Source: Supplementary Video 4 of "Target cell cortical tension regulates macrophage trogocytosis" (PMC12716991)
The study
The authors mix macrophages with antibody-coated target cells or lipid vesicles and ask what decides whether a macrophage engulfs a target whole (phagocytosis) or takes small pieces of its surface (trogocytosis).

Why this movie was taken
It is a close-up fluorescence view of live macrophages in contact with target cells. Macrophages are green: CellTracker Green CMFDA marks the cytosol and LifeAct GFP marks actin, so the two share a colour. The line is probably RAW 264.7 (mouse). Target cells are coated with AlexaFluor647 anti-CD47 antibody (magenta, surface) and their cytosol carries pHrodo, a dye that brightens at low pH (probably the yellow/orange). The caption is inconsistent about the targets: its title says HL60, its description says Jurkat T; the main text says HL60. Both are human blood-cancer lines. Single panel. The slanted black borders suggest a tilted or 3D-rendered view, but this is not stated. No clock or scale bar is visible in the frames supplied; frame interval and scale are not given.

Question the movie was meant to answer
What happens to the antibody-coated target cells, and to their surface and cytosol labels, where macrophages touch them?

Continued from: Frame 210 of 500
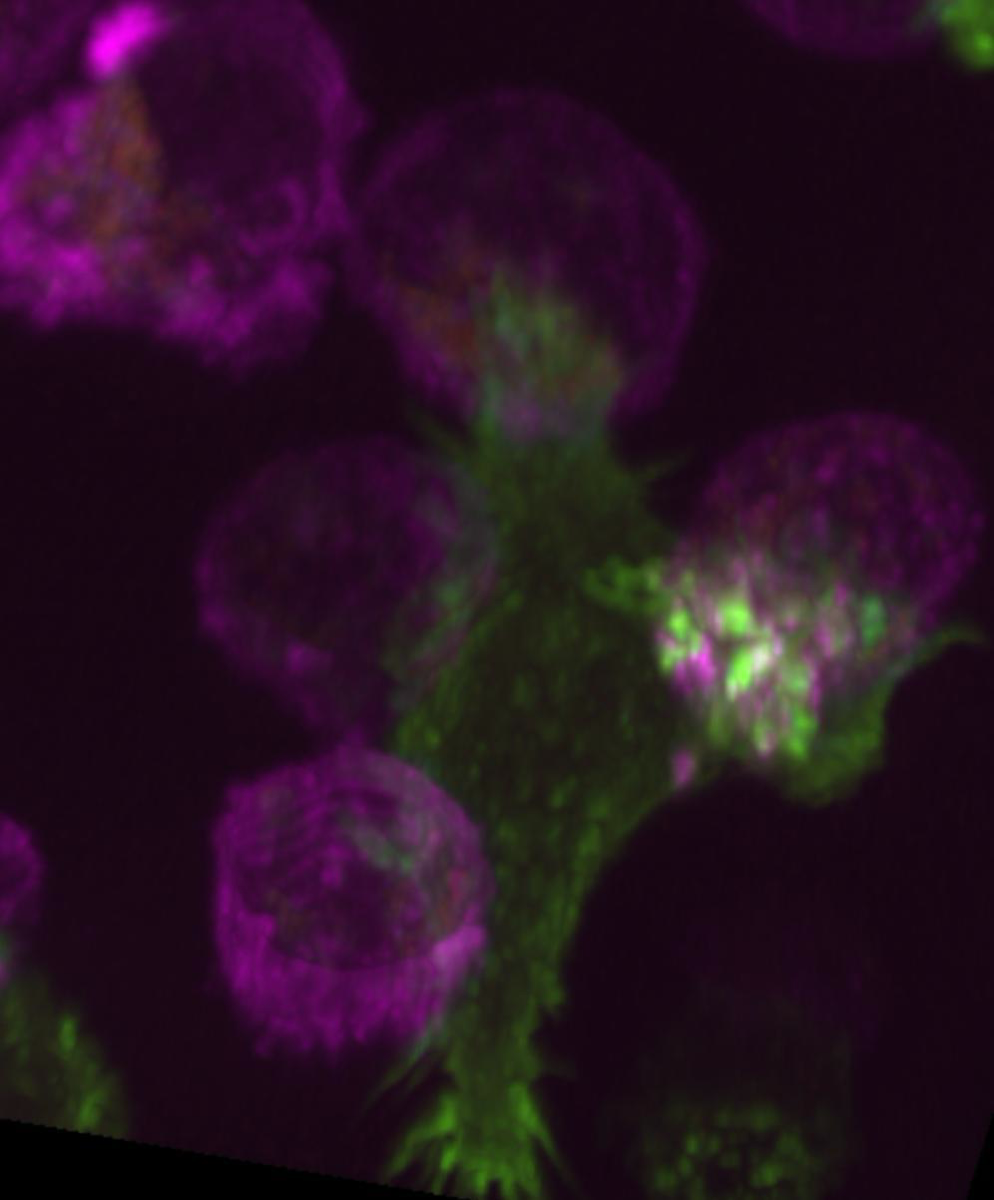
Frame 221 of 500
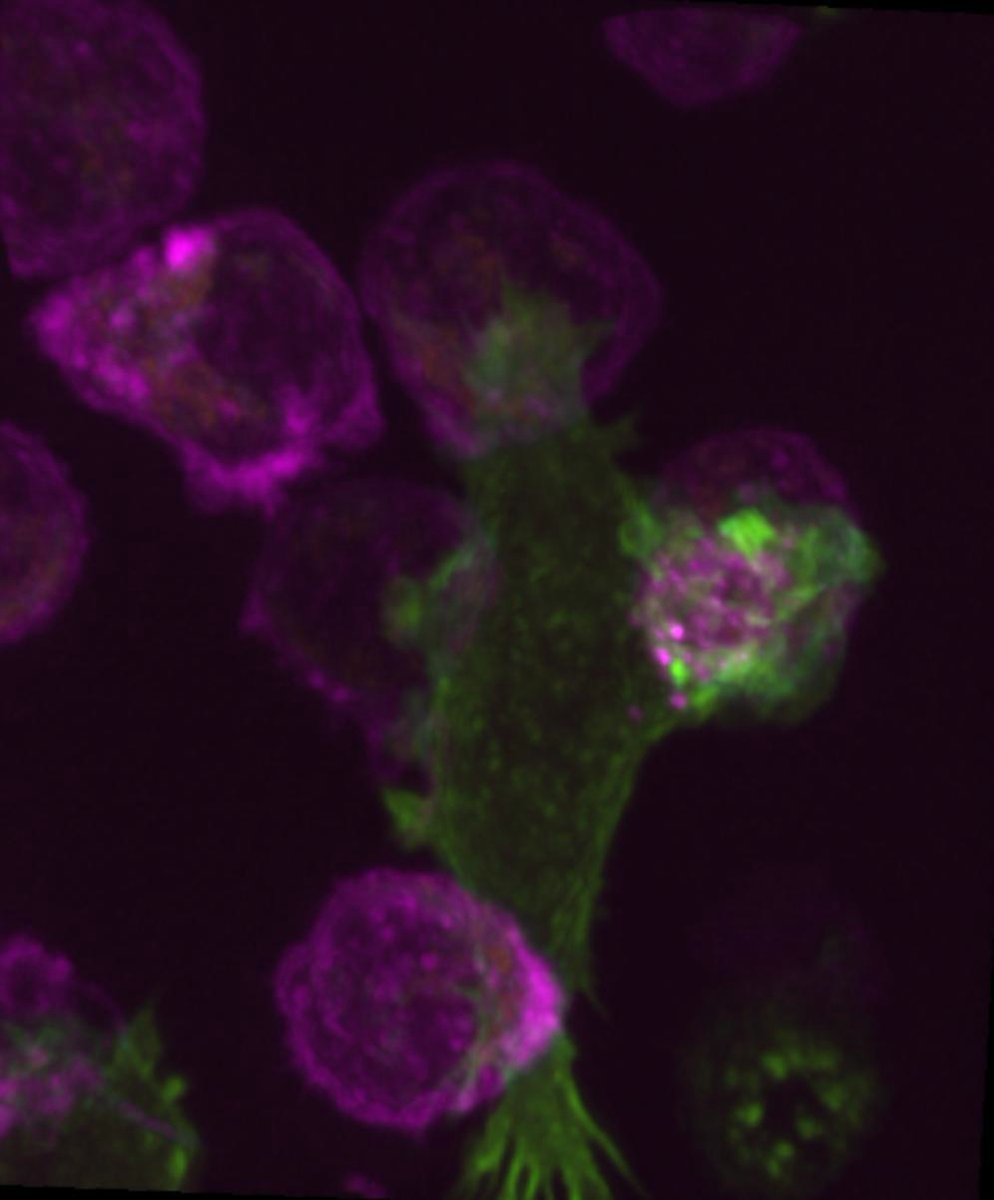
The macrophage is probably tightening and extending its hold on the most engaged target. The change comes in one early step, then the cells persist as the view turns. At that contact, the coarse anti-CD47 clumps give way to a finer network of dots and strands. LifeAct/CMFDA-positive actin sits among and around them, with one dense spot and folds reaching the target's far edge. Less of the target appears bare, but a cap remains exposed; because the angle changed too, true coverage is uncertain. Local Fc receptor-driven pulling and a partial cup both still fit.

A few tiny anti-CD47 dots now lie at or just over the macrophage's margin beside this contact. They are the best candidates yet for bites, although none was seen to detach and they could sit on the outside.

Along the opposite flank, small actin protrusions meet the dim target, whose outline becomes angular, perhaps from local traction. The patched target's dense antibody now faces the macrophage's splayed end, again favouring rotation or redistribution over loss.

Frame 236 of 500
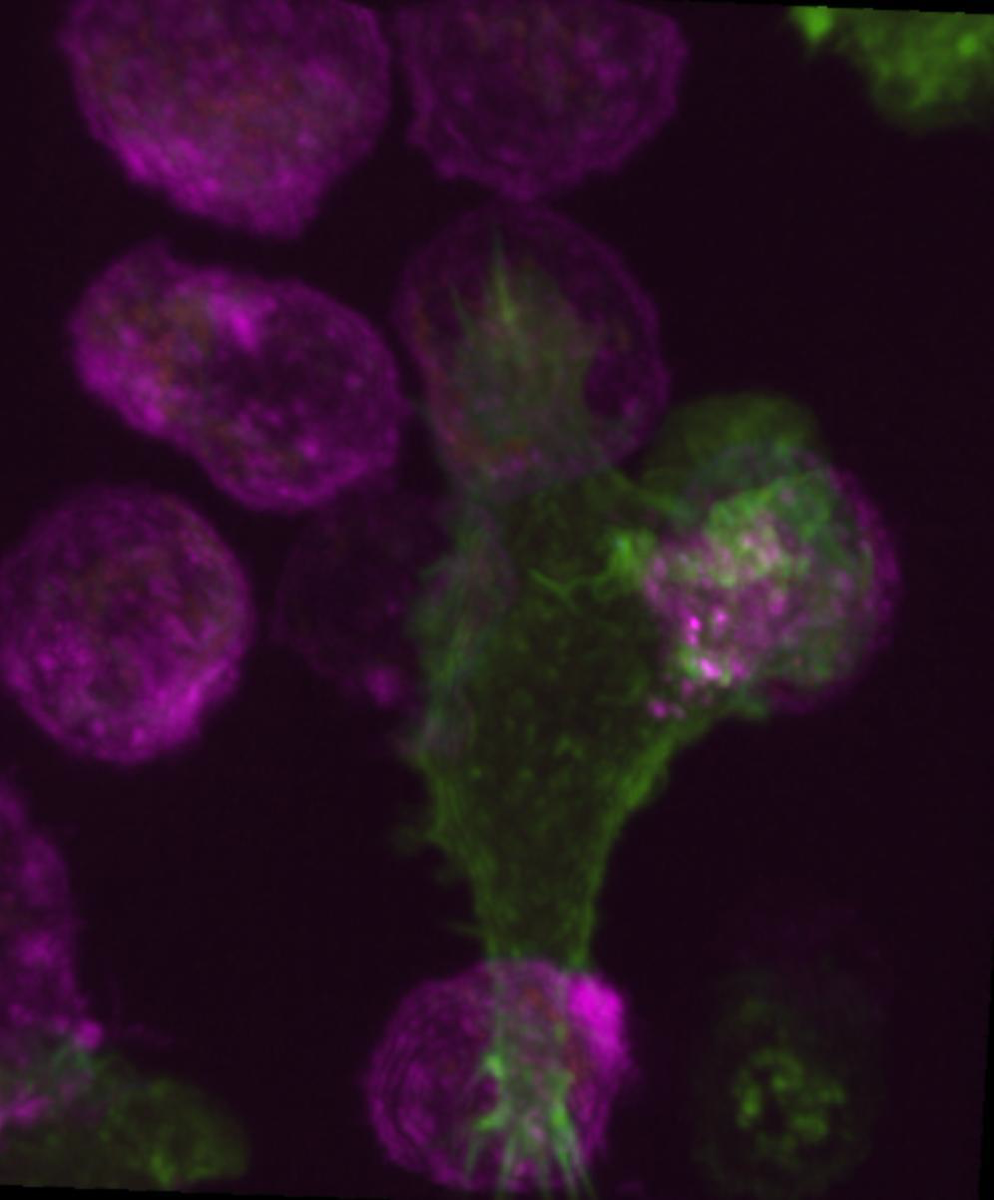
The macrophage shifts its hold on the most engaged target rather than closing a cup around it. Its actin first spreads from a dense spot and folds into a broader mesh, then a rounded LifeAct/CMFDA-positive lobe swells over the formerly bare cap. Meanwhile, an anti-CD47 rim becomes exposed along the target's far side, so my earlier "tightening" was too strong; the target may also be rolling. Anti-CD47 dots multiply where this contact meets the macrophage's margin, as continued local pulling would produce, but none can be followed inward.

On the newer target, the actin fan extends fine spikes, probably filopodia-like bundles exploring its surface. The patched target slides across the splayed end, whose fibres now cross its face while its antibody patch persists. The dim target fades further, leaving one antibody spot; depth or membrane loss could explain this.

A neighbouring target not touching this macrophage changes from angular to two-lobed as its antibody patches loosen, so targets also reshape and redistribute antibody without its direct grip.

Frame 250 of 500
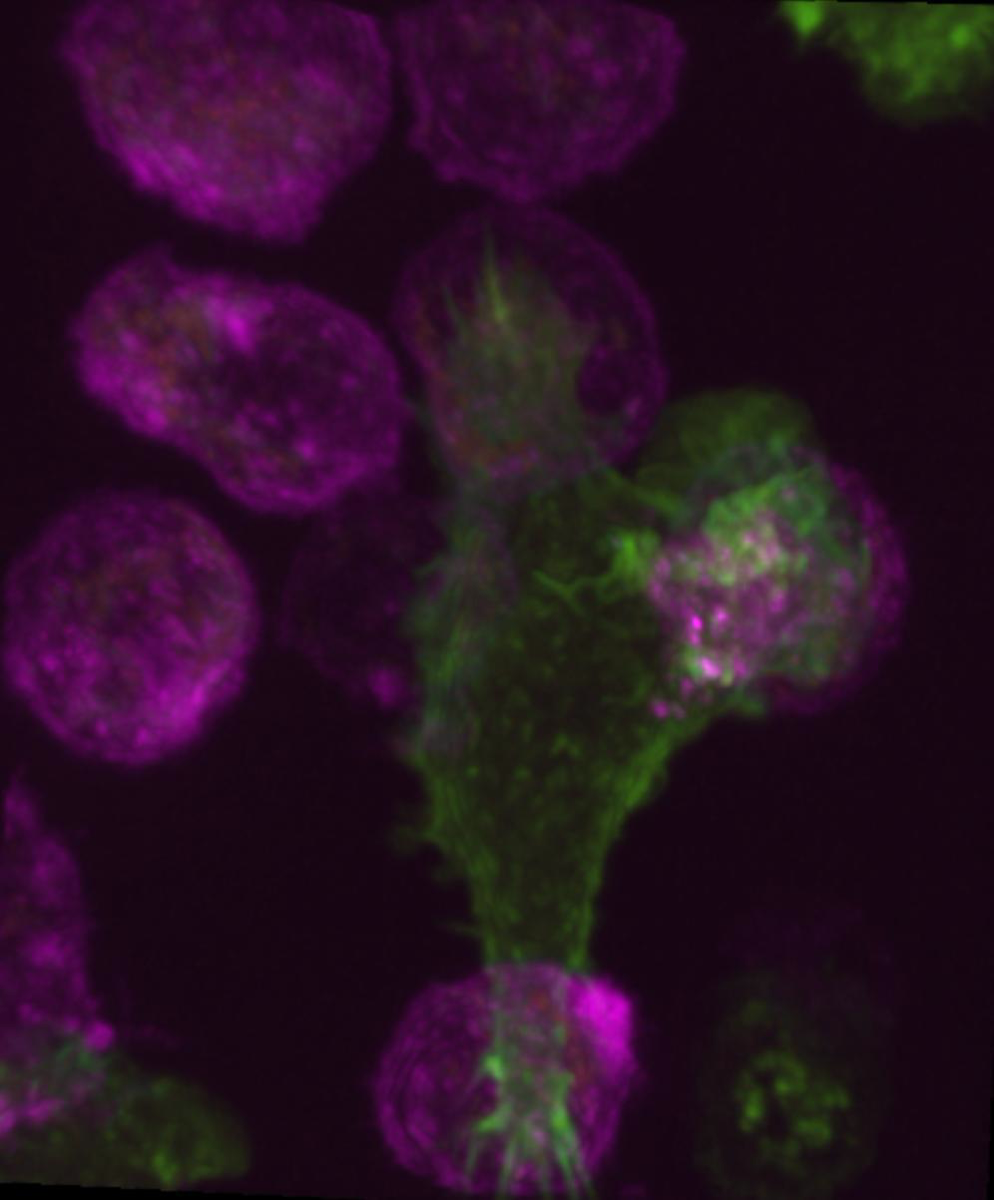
The macrophage and its targets show no clear remodelling here. Actin spots, surface spikes and anti-CD47 patches keep their pattern while the view turns slightly, so playback is probably paused again and the stasis says nothing about whether uptake has stalled.

The small turn does add some depth information. The patched target shifts sideways relative to the macrophage's splayed fibres, so its bulk probably lies above or below them rather than being held within them. Some of the "slide" I reported earlier could likewise have been a change of viewpoint. At the most engaged target, the far anti-CD47 rim moves outward slightly, whereas the actin mesh, antibody clumps and marginal dots stay almost fixed against the macrophage. The dots therefore probably sit near the contact plane, as bites or tethered membrane would, but this cannot show that they are severed or inside. The exposed rim still argues against a completed cup in this view, and no clear pHrodo signal appears in the macrophage body.

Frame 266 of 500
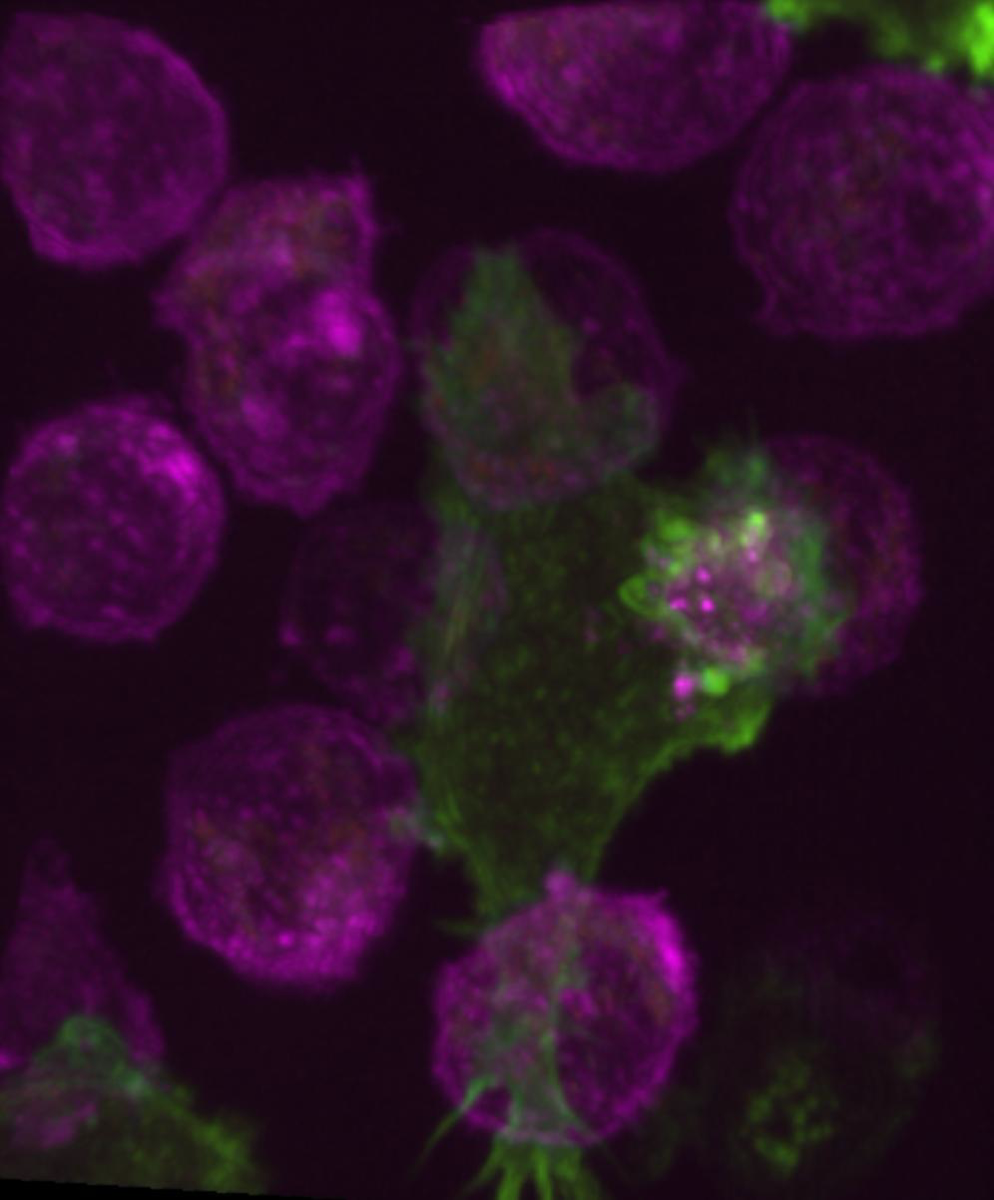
The macrophage advances over its most engaged target, then withdraws without closing a cup. In the first of two steps, LifeAct/CMFDA-positive lobes swell over the far side and beside the contact. After a hold, probably paused playback, the second leaves actin in bright spots and loops around the anti-CD47 clumps, with much of the far half bare. Such reversal favours repeated local pulling over steady engulfment, although a stalled cup could also retreat.

Anti-CD47 coarsens into discrete dots within this actin, and a larger one sits at the macrophage's margin beside an actin spot. It is a strong bite candidate, but its severance and uptake remain unseen.

A previously untouched target drifts to the opposite flank, where a small actin protrusion meets it, probably a new foothold. On the newer target, the spiky fan smooths and extends a side lobe. The dim target's rim and several antibody spots become clearer, so its earlier fading was probably depth or redistribution rather than membrane loss.

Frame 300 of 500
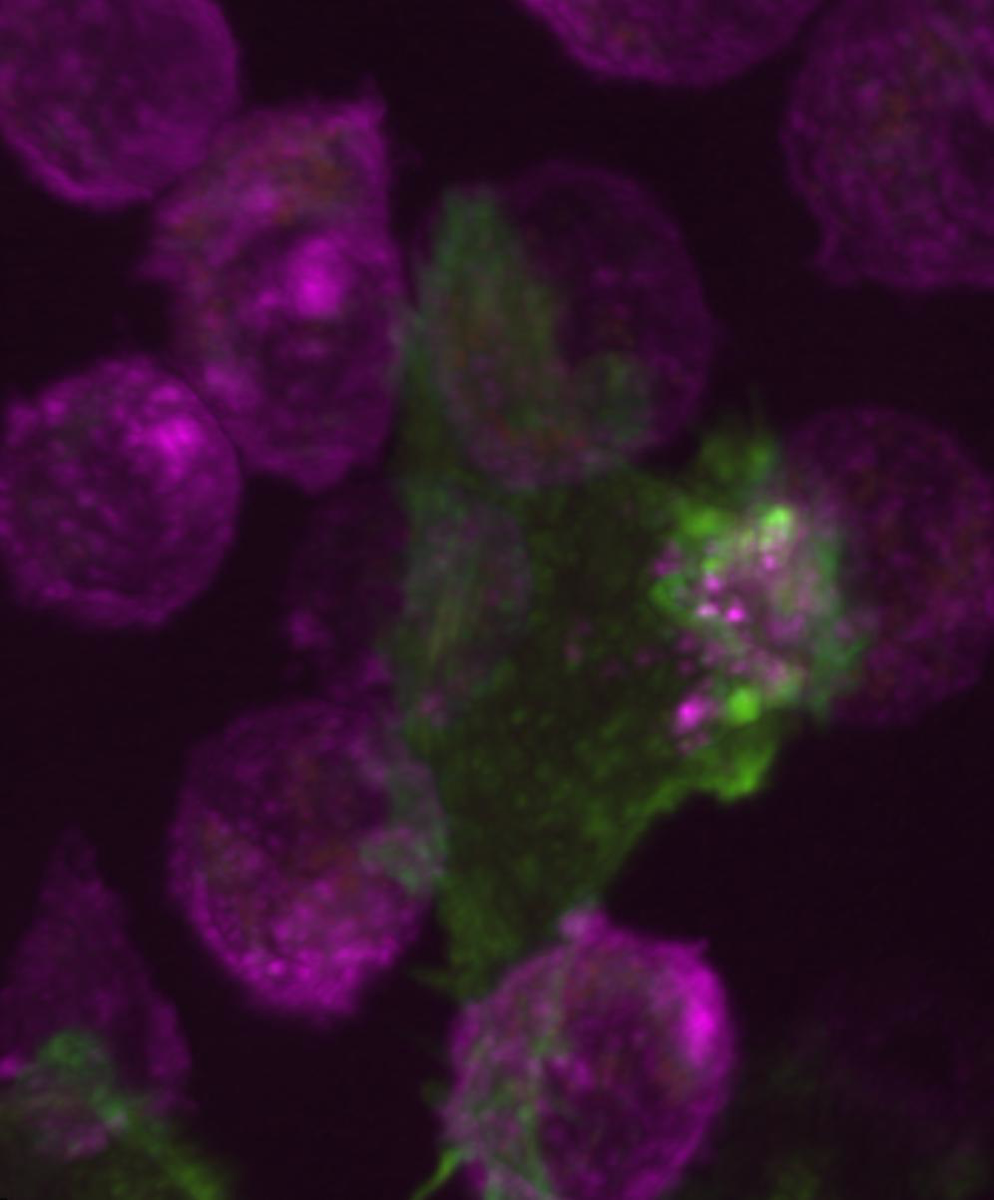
The macrophage and its targets show no clear remodelling: the view tilts and partly returns while their actin and antibody patterns persist, so playback is probably paused and uptake speed cannot be judged.

The tilt separates structures by depth. All the gripped targets shift the same way relative to the macrophage body, so their bulk probably sits on one side of a flatter, spread cell. At the most engaged target, the rounded bulk swings outward while the anti-CD47 dots stay with the macrophage, and several fainter dots lie over its body, away from the target's outline. This strengthens the case for bites, although tethered or surface-bound membrane remains possible.

The largest dot separates from its neighbouring actin spot, so that spot probably does not enclose it, as last frame's side-by-side view might have implied. On the opposite flank, the new foothold overlaps the target as a broader actin patch, but viewpoint explains this without growth. No clear pHrodo signal appears in the macrophage body.

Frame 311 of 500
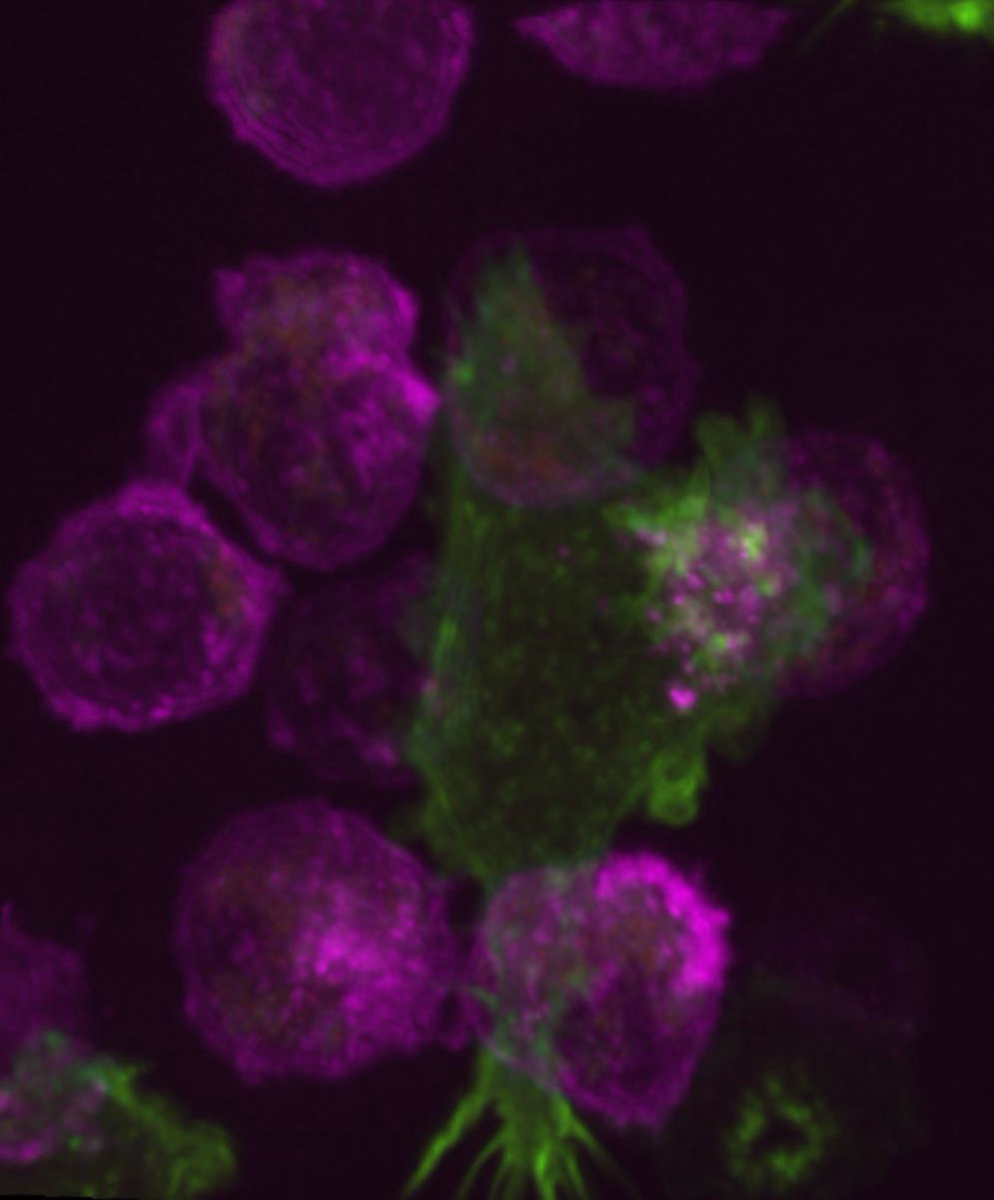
The macrophage keeps working its most engaged target with local pulling while letting go elsewhere. The remodelling comes in one early step, and then the cells hold still as the view turns slightly, so playback is probably paused again. At that contact, the bright actin spots loosen into a mesh and the anti-CD47 breaks into finer dots, while the target's far rim remains exposed. Just beside it, the macrophage margin forms a small, hollow actin-rimmed lobe with no clear antibody inside, probably a curled ruffle or macropinocytic cup rather than a captured bite. The largest anti-CD47 dot persists at the margin, and a few faint dots still lie over the body beyond the cluster. They fit small bites, though their faintness makes them hard to follow.

On the opposite flank, the actin foothold disappears from the recently contacted target, so that contact was probably exploratory. The patched target's antibody widens into a crescent above the splayed fibres, again favouring redistribution. Faint pHrodo near the actin fan lies within the newer target's outline, so it does not show acidified cargo.

